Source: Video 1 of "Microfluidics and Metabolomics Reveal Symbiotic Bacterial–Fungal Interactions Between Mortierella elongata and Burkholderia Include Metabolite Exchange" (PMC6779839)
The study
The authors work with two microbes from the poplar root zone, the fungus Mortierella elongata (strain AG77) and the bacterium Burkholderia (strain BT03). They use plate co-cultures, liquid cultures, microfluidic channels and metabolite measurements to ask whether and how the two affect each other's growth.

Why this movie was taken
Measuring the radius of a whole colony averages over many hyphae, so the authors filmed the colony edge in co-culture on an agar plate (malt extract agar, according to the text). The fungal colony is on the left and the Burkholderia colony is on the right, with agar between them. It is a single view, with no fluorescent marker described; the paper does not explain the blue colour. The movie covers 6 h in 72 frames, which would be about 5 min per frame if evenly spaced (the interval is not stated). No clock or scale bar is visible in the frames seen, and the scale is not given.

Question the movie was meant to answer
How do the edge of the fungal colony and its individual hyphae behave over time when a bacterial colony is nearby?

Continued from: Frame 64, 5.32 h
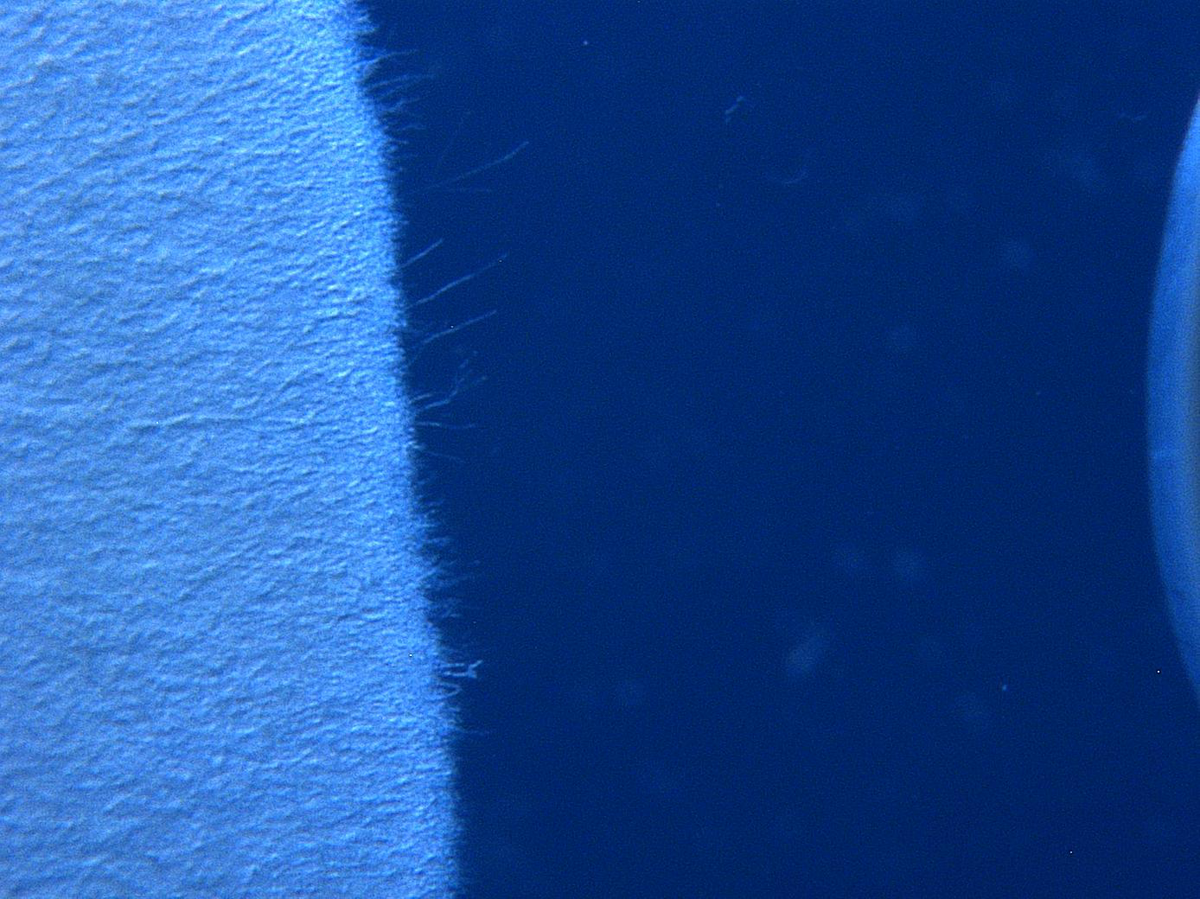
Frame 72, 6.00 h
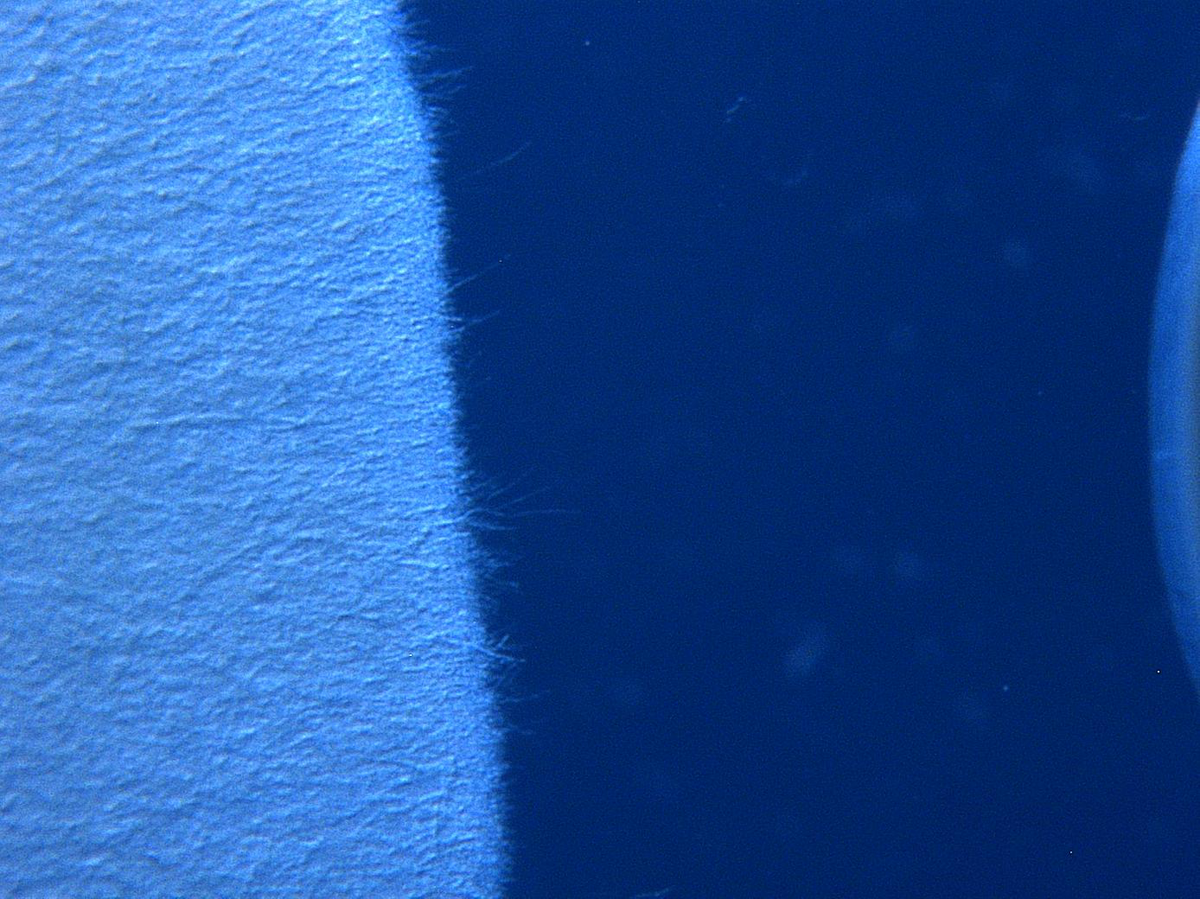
Aerial Mortierella hyphae keep dropping onto the agar while the substrate front grows on independently. At 5.41 h a spray of filaments appears beside the small forked tuft, with shorter ones along the margin next to it, all within one 5 min step. The tuft itself is unchanged and is soon overtaken by the mat, so the spray is a separate arrival rather than a continuation of the tuft's slow growth. At 5.58 h a long filament lies along the edge of the view, reaching more than a quarter of the remaining gap ahead of the margin. Another fan appears at 5.83 h, spanning almost a fifth of that gap, with a bright strand running back over the mat, and a further short strand crosses the margin at 5.92 h. The fan dims by 6.00 h without its longest tip retracting, as if settling into a water film. The older stranded tips stay fixed as the mat buries them.

The margin gains about another 4% of the starting gap, closing a little over a third over 6 h. Burkholderia's edge shows no clear spread. Neither progressive slowing nor steering is visible, but without a bacteria-free control, constant inhibition or stimulation, or a bacterial role in the collapses, remains untested.

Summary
Mortierella elongata spreads by extending many hyphal tips in parallel, while branching probably fills in the mat behind them. From 0 to 6 h its margin advanced steadily, by about 4.5–5% of the starting gap every 0.76 h, and closed a little over a third of the distance to Burkholderia. The front stayed almost straight and the fringe short, so infilling kept pace with the leaders. Steady supply from the mycelium behind is the likely reason.

From about 1.9 h a second behaviour appeared. Single hyphae (1.94 and 2.20 h), then groups (3.72, 4.06, 4.39–4.48, 5.41 and 5.83 h, with another long filament at 5.58 h), lay far beyond the margin within single 5 min steps, several with side branches already formed. Their tips then mostly stayed put, and many dimmed or were overtaken. They were probably aerial hyphae that fell onto the agar. By contrast, one small tuft (4.65–5.3 h) lengthened step by step at up to the front's speed and forked, as growing hyphae should. The Burkholderia edge showed no measurable spread once a small drift shared by the agar specks is allowed for. The colonies never touched.

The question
The movie answers the descriptive question partly. The fungal edge advances at a nearly constant rate, with no progressive slowing (if anything it is about a tenth faster in the second half, partly because the edge looks sharper) and no dent opposite the closest part of the bacterial colony. Individual hyphae do not all follow the edge: long outliers appear abruptly, stop, and are buried or swept aside. Neither the edge nor the outliers show clear steering toward or away from Burkholderia.

Whether Burkholderia causes any of this is not answered. With no fungus-only control and no contact, constant inhibition, constant stimulation or a bacterial trigger for the outliers all remain possible. In related Mortierellaceae, growing with a Pseudomonas changed radial growth and the amount of aerial mycelium in a strain-specific way (PMC9905594), so such effects are plausible.

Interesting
First, outlying hyphae arrive in groups, and one group visibly rearranges at 4.39–4.48 h. Tufts may share an aerial support that collapses under droplets, drying or weakened walls. A haze, probably condensation, cleared from the bacterial side to the fungal margin by about 3.1 h, and the first two hyphae fell while it was clearing; this is only a coincidence in time. In the authors' microfluidic movie of the same fungus, leading hyphae lengthen gradually, with no comparable leaps. I am confident the outliers are not steadily growing, and fairly confident they fell. Side-view or focus-stacked imaging every few seconds, with humidity controlled and with and without bacteria, would test this.

Second, outlier tips stop for good: several from 4.39 h hold the same places on the agar at 6 h. They may be dried, damaged or poorly supplied with cytoplasm. In another soil fungus, aerial hyphae were water-repellent while those grown wet were not (PMC5081359), so an aerial hypha may be ill-suited to the agar surface. The arrest is clear, its cause a guess. Viability and membrane dyes, or tracking of cytoplasmic streaming, could separate these explanations.

Third, Burkholderia does not spread while the fungus advances. Fungal inhibition, nutrient limits, dry agar or simply slow colony expansion could explain it. I am confident of the stillness at this resolution, but not of the cause. Bacteria-only plates, varied distances and fungal culture filtrate would test it.

